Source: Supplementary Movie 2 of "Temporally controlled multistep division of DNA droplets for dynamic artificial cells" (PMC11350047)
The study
The authors build liquid droplets from synthetic Y-shaped DNA nanostructures, with no living cells, and test how chemical reactions act on their behaviour over time. Two nanostructures, Y-A and Y-B, do not bind each other directly; two DNA linkers (about 90% ordinary, 10% a second type) join them in mixed droplets. Single-stranded trigger DNAs cut the linkers. Triggers for the second linker are added bound to inhibitor RNAs, which the enzyme RNase H degrades.

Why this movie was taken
It is one condition in a series varying RNase H or inhibitor RNA. Here RNase H is 0.025 U/µL and total inhibitor RNA is 1.5 times its trigger DNA. Green is Y-A (6-FAM); blue is Y-B (Alexa 405). Single-panel confocal view at 60 °C after trigger mixture was added. The printed clock runs from 3 min 38 s to 1 h 0 min 38 s, about 1 min per frame; its zero point is not stated but is probably the addition. Scale bar 20 µm.

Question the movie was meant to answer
Does the arrangement of the two DNA components in the droplets change over time in this condition, and if so when and how?

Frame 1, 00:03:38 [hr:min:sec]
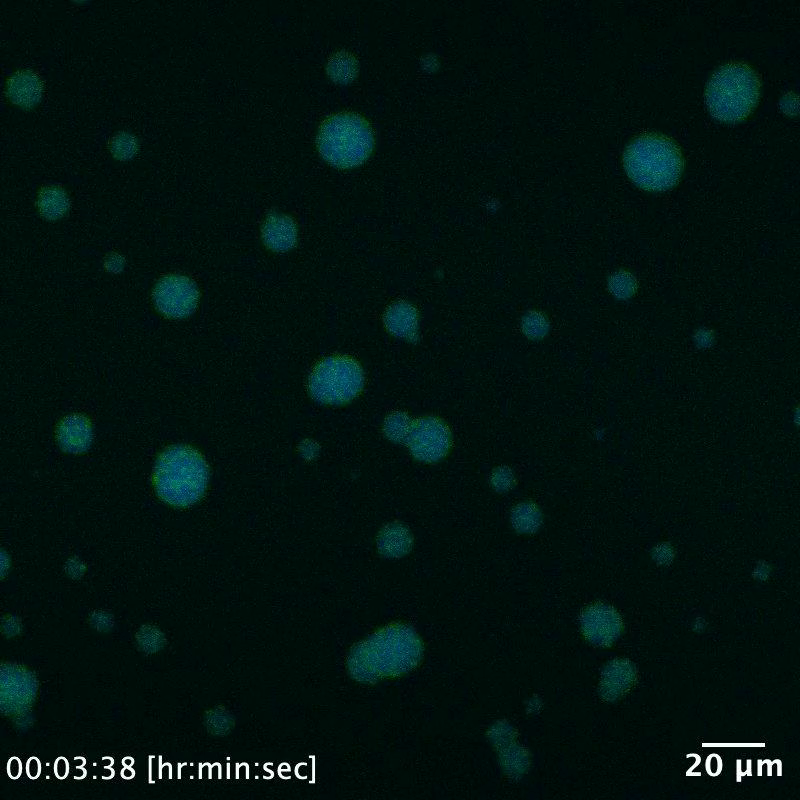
These droplets are condensates of synthetic DNA, with no living cells or membranes. Y-shaped nanostructures bind through their arm ends into a network whose bonds break and re-form at 60 °C, so the material flows like a liquid. Y-A (6-FAM) and Y-B (Alexa 405) do not bind each other, so the two linkers are what keep them in one phase. Trigger DNAs cut those linkers. Triggers for the second, minority linker start out masked by inhibitor RNA, and RNase H, which degrades RNA paired with DNA, should free them gradually. With inhibitor in 1.5-fold excess, free RNA can probably recapture released triggers, so RNase H would have to remove the surplus before cutting proceeds. The movie therefore asks whether this reaction works as a timer for demixing.

At 3 min 38 s the droplets are still mixed: Y-A and Y-B overlap throughout droplets of up to about 18 µm, with no separate domains. Enough linker evidently remains to hold them together, although the majority linker may already be under attack. Some droplets have a faint Y-A-rich edge, which could be early surface enrichment or merely a focus offset between channels. Round outlines and touching or peanut-shaped pairs fit liquid droplets that are coalescing, though one frame cannot show fusion.

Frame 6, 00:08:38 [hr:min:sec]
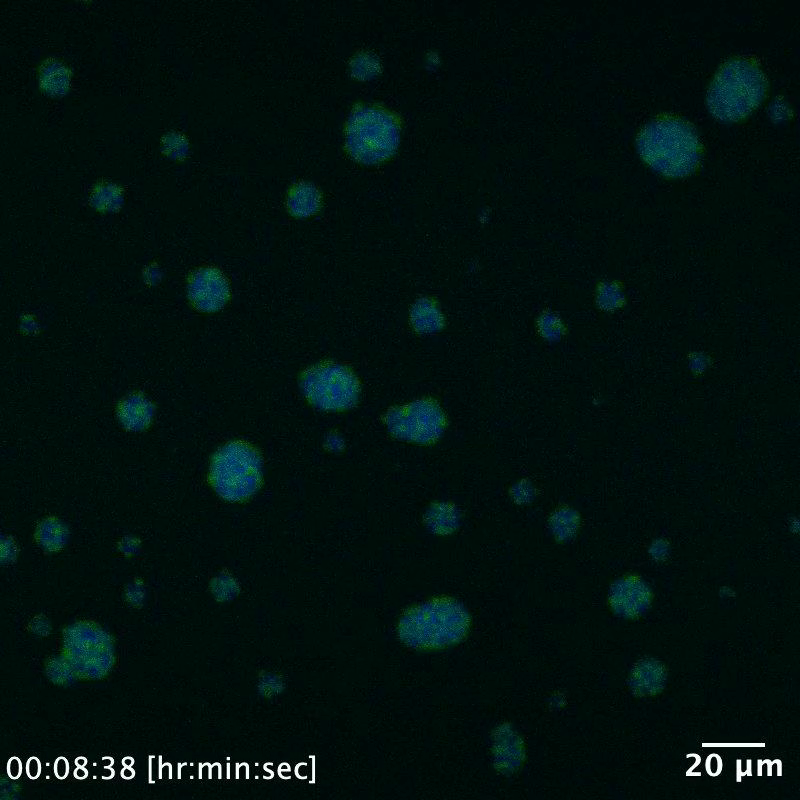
The mixed droplets have begun to separate internally, while each still holds together as one body. Y-A gathers into micrometre-scale patches, many at the rim, and Y-B-rich spots appear between them. Hints at 5 min 38 s sharpen gradually, becoming clear in many droplets by 7-8 min. The discrete rim patches make a mere focus offset a weaker explanation for the earlier Y-A edge.

Probably the unmasked triggers have cut much of the majority linker, so like nanostructures now favour each other, while the still-protected minority linker keeps the two phases attached. Some early RNase H release cannot be excluded. Rim patches would fit triggers entering from outside, and the two large neighbouring droplets that stay nearly uniform might be lagging for that reason, though not every large droplet does.

Outlines turn scalloped, as if the phases now differ in surface tension. Yet the material still flows: the large peanut-shaped droplet relaxes into an ellipse, and the touching pair partly merges.

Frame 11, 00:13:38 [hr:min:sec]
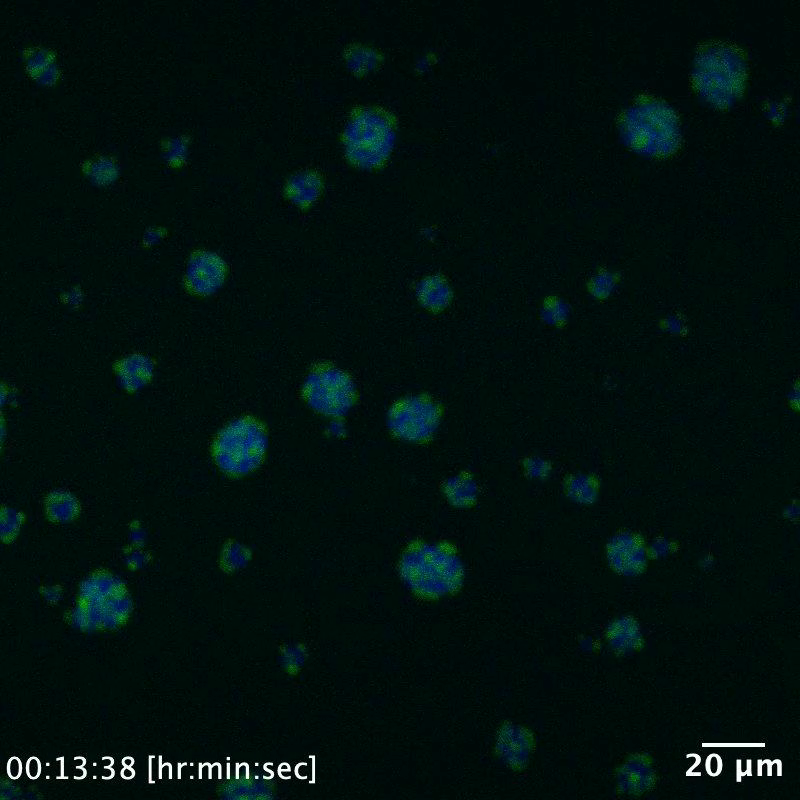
The two DNA phases are demixing further inside each droplet but are not coming apart. Y-A and Y-B domains sharpen and coarsen gradually, to roughly 2-4 µm, probably as like patches fuse and residual cross-linking falls. Small droplets have room for only a few domains, so several now consist of a Y-B-rich centre carrying a few Y-A lobes. The Y-A patches bulge more strongly, making outlines more scalloped.

The phases still share extensive contact, and I see no clear release of pure Y-A or Y-B droplets. The surviving minority linker probably bridges the phases and lowers the cost of their interface, which would suit a patchy state. RNase H has therefore probably not yet freed enough trigger to remove it.

The two lagging large droplets now pattern too, one more clearly than the other, so they were delayed rather than resistant. The material remains fluid: the ellipse shortens towards a circle, the pear-shaped droplet rounds up, and the touching pair merges further.

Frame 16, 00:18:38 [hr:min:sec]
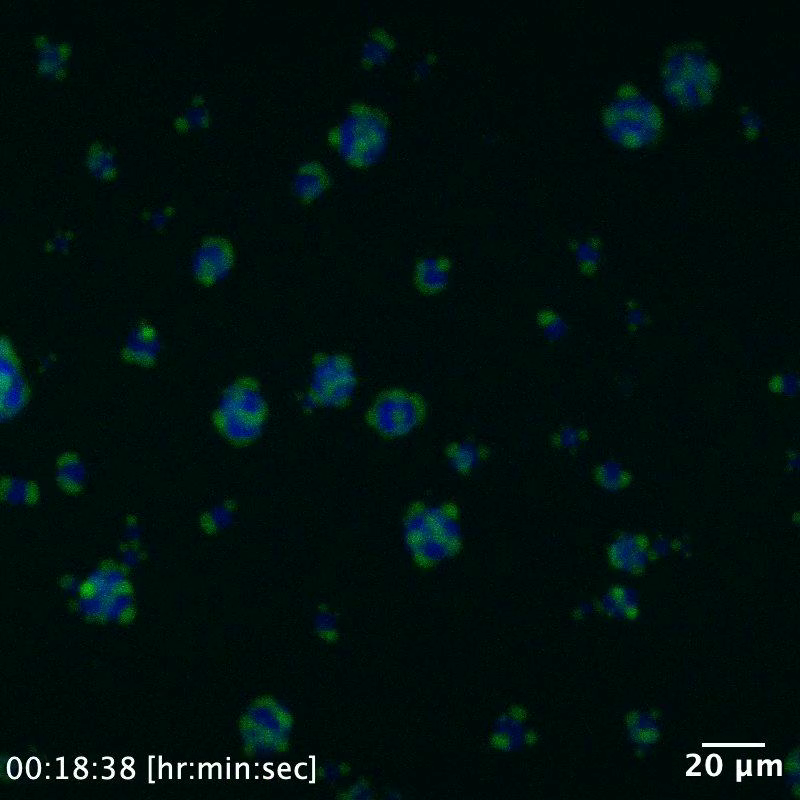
The DNA phases keep coarsening, and their contacts are beginning to narrow, but Y-A and Y-B still stay attached. Small droplets have gone furthest: many are now a Y-B-rich core carrying two to four rounded Y-A lobes. A few are simpler still, with a Y-B middle flanked by two Y-A caps, or nearly one lobe of each. Like domains probably fuse as they flow together, and small droplets have few to merge over short distances. Large droplets keep many patches, though these are broader, and the two laggards are now both clearly patterned.

The Y-A lobes bulge as near-spheres, which suggests that the Y-A/Y-B interface is becoming costlier as bridging linker is lost. RNase H may have begun freeing triggers for the minority linker, but continued cutting of the majority linker, or slow relaxation alone, could look the same. The change is gradual, with no sudden step and no clear detachment of a lobe, so enough linker probably remains to hold the phases together.

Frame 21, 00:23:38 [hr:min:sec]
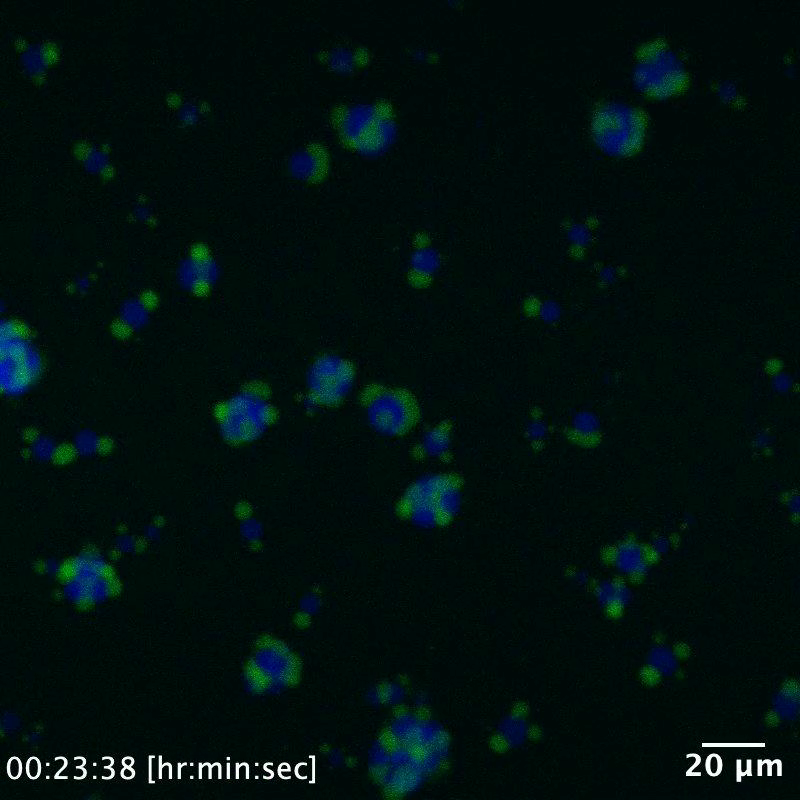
The Y-A and Y-B phases are losing their grip on each other, yet nearly all lobes still hold on. In small droplets, Y-A lobes have become nearly complete spheres touching the Y-B core through narrow necks, giving dumbbells and three- or four-armed clusters. One droplet that was already a simple two-lobed pair narrows its contact further with no domains left to merge, so coarsening alone explains less than I allowed. Bridging linker is probably still being cut, making the shared interface costlier. That fits RNase H gradually freeing the masked triggers, although residual majority-linker cutting could contribute.

The very smallest contacts may already be failing: in one of the tiniest clusters, toward the upper left, a Y-A lobe appears to have come off by 23 min 38 s and stands about 5 µm clear of its Y-B core. Elsewhere attachment persists, and a small Y-B core with two Y-A lobes turns as one unit. Two neighbouring droplets on the left meet and come to share one Y-A lobe while their Y-B cores stay separate, consistent with like phases still fusing. Large droplets lag with broader patches, some now bulging strongly.

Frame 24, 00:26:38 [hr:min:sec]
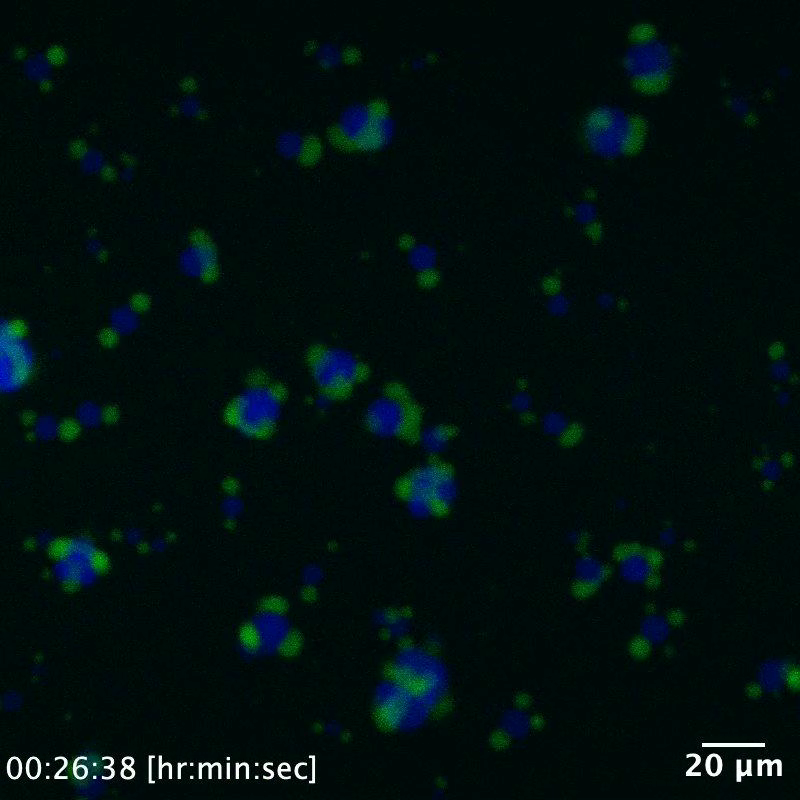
The DNA droplets have begun to release whole lobes, so the bonds bridging Y-A and Y-B are now failing at the weakest contacts. In a small left-hand cluster, a tiny Y-A lobe leaves its Y-B core between 24 and 26 min and stays apart. In another, a small Y-A lobe touching its core at 25 min 38 s lies about 11 µm from it a minute later, while the larger lobe holds. Small necks probably fail first because they contain the fewest bridges and thermal motion suffices to break them. This strengthens the case that RNase H has freed triggers against the minority linker, though the cutting itself is not visible.

Most lobes remain attached, including the Y-A lobe shared by two cores. Large droplets are catching up: their patches merge quickly, giving one a clear Y-B core with three bulging Y-A lobes and another two opposite Y-A caps. A former Y-A crescent rounds into a sphere on its Y-B partner, as expected if their shared interface keeps becoming costlier.

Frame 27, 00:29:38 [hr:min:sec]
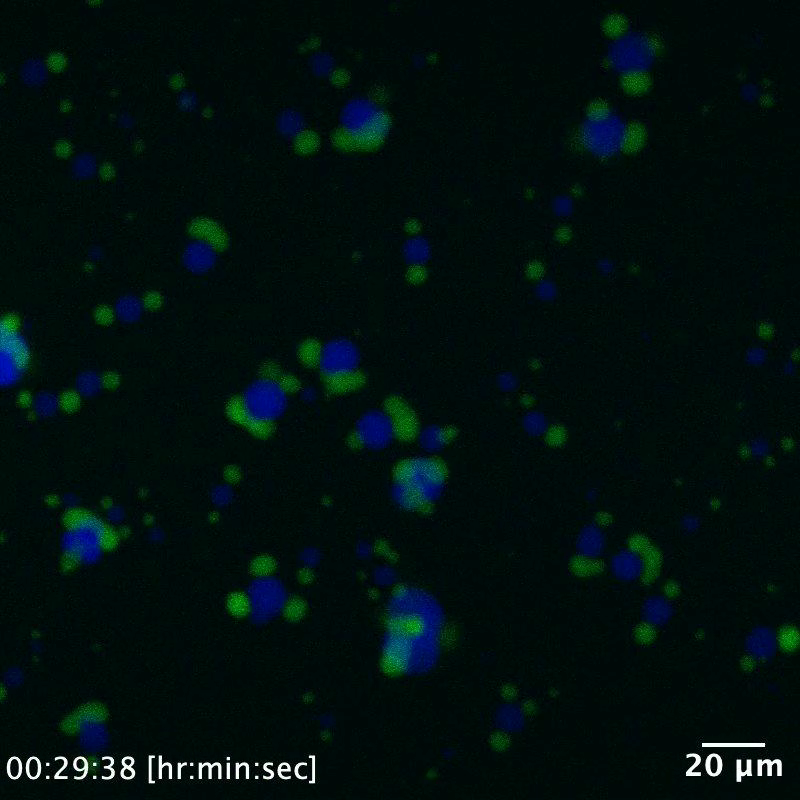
The mixed DNA droplets are now coming apart in earnest, so bridging between Y-A and Y-B has probably fallen below what holds a small contact together. What began with a few lobes now affects many small clusters: Y-A spheres stand clear of their Y-B cores, often on several sides of one core. A compact cluster beside the largest droplet opens into separate Y-A and Y-B bodies mostly between 27 and 29 min. Such near-simultaneous release fits minority linker being cut throughout the sample, as expected if RNase H has used up the inhibitor surplus, though neither molecule is seen. Released lobes stay close by, so they seem to drift apart by diffusion.

Bigger droplets follow later. One Y-B core now holds its three rounded Y-A lobes by narrow contacts, and elsewhere crescent-shaped Y-A lifts from its core while still curved, probably because contact is lost faster than the viscous DNA liquid rounds up. The largest droplet and a nearby patchy one remain compound, and the chain sharing a Y-A lobe still holds.

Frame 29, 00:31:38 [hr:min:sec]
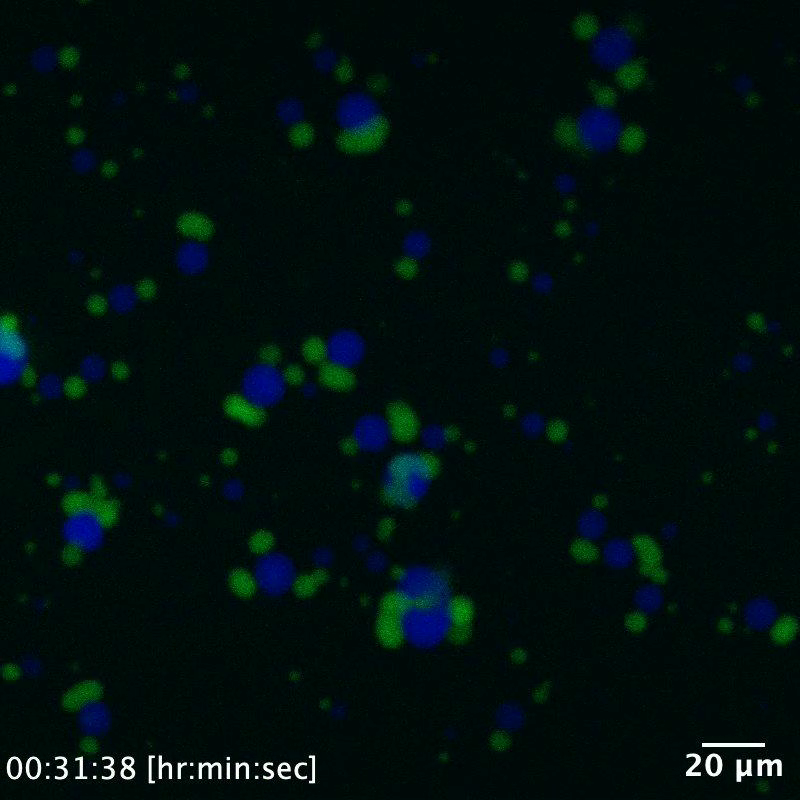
The DNA system is moving from separation at small contacts to the break-up of larger droplets, and the same-type bonds clearly survive. Near the lower edge, one small cluster's Y-A lobe drifts to about 20 µm from its Y-B core. Crescents that had lifted off Y-B partners become bean-shaped or oval within two minutes, supporting the idea that contact is lost faster than this viscous liquid rounds up.

Freed Y-A still recognises Y-A: a lobe of the three-lobed droplet meets a neighbour's small Y-A droplet and begins to join it, while Y-B keeps its own spheres. Trigger cutting therefore appears confined to the linkers.

The largest droplet now shows two Y-B bodies divided and flanked by Y-A, through rearrangement, rotation or both. Another large droplet resolves into a Y-B sphere with one Y-A cap. A patchy central droplet still lags; its overlapping signals may be stacked phases rather than true mixing. The chain's shared Y-A lobe stays close to both cores, but an outer lobe has come away.

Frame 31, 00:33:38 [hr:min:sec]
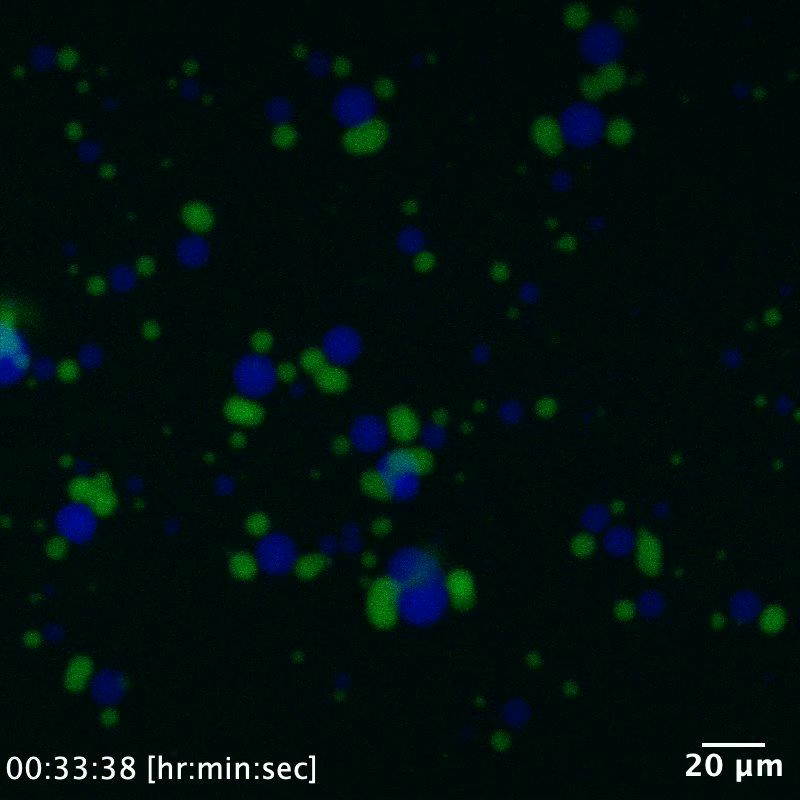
Loss of Y-A/Y-B bridging now reaches the largest droplets. In the biggest one, the Y-A side lobes become smooth ovals, the smaller one standing clear of its Y-B neighbour, while Y-A signal between the two Y-B bodies fades, perhaps by flowing out or leaving the focal plane. The lagging patchy droplet resolves into Y-B with two protruding Y-A lobes; its remaining overlap probably reflects stacked phases, as suspected. The large capped droplet's Y-A rounds into an oval with a narrower contact.

Same-type cohesion continues. Y-A lobes from two neighbouring Y-B spheres meet by 32 min 38 s and begin merging, and the earlier joined Y-A pair shortens into a teardrop. Two small Y-B droplets also come into contact, though whether they fuse is unclear. The chain's freed outer lobe drifts to about 20 µm from its former core, consistent with diffusion after release. All this fits continued minority-linker cutting, with large droplets delayed by wider interfaces and slower flow.

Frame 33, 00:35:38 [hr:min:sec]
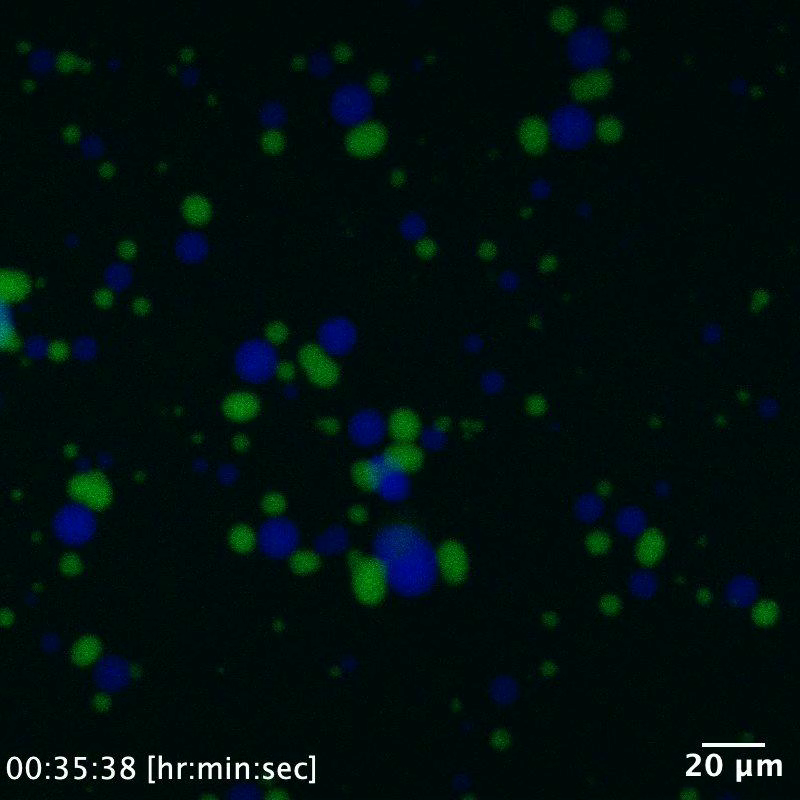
The DNA system is now largely sorting itself into pure phases: with most bridging lost, like material fuses with like while unlike droplets only touch or drift apart. In the largest droplet, the two Y-B bodies merge into one smooth egg shape within two minutes as the Y-A signal between them nearly disappears; that layer has drained or left the focal plane, letting Y-B meet Y-B. Its Y-A side lobes stay outside, and the left one takes in a small Y-A neighbour. The small Y-B droplets left uncertain earlier do fuse, becoming one oval, so Y-B's own bonds are intact as well as Y-A's.

Merged Y-A pairs shorten into single ovals and former crescents round up, as surface tension pulls a viscous liquid towards spheres. The central patchy droplet still lags, though its overlap is shrinking. Many unlike droplets remain in contact: about two thirds of the Y-A area lies within 1 µm of Y-B, against about a quarter expected by chance. Release has therefore been only partial so far, and slow separation or weak remaining attraction could both contribute. Nothing here marks a new cutting step; slow flow and coalescence could account for most of this change.

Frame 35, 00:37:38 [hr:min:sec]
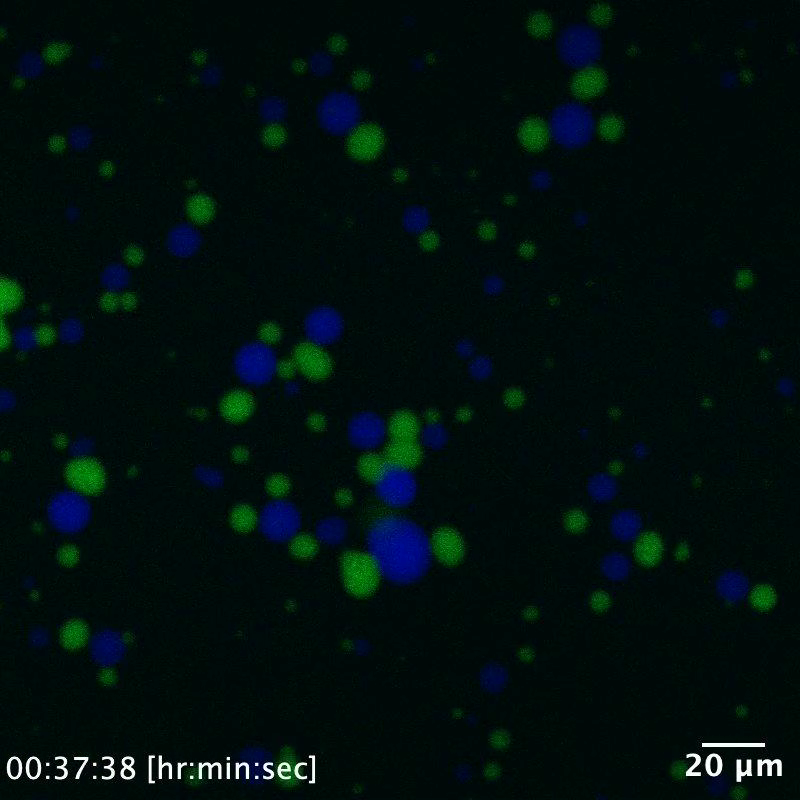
The DNA system is now mainly rounding up and sorting like with like, and its last patchy large droplet is resolving. In that central droplet, the Y-B parts gather into a single sphere and the Y-A/Y-B overlap shrinks to its upper edge. Its two Y-A lobes move together on one side, and the right one joins a neighbouring Y-A sphere through a widening neck.

Y-B coalesces equally well: a small pair left of centre meets by 36 min 38 s and becomes one oval a minute later, while the largest Y-B body relaxes from an egg towards a sphere. The faint, blurred Y-A beside that body suggests that some of the Y-A once between its halves moved out of focus, rather than simply draining away.

Unlike droplets stay round and do not mix, so bridging is too weak to pull the phases together. It may not be gone, however: only 2 of 27 Y-A/Y-B pairs that were touching at 35 min 38 s opened by more than 1.5 µm in these two minutes, whereas half of the pairs starting 2-8 µm apart did. Surface tension and diffusion now set the pace of the visible changes, without an evident new cutting step.

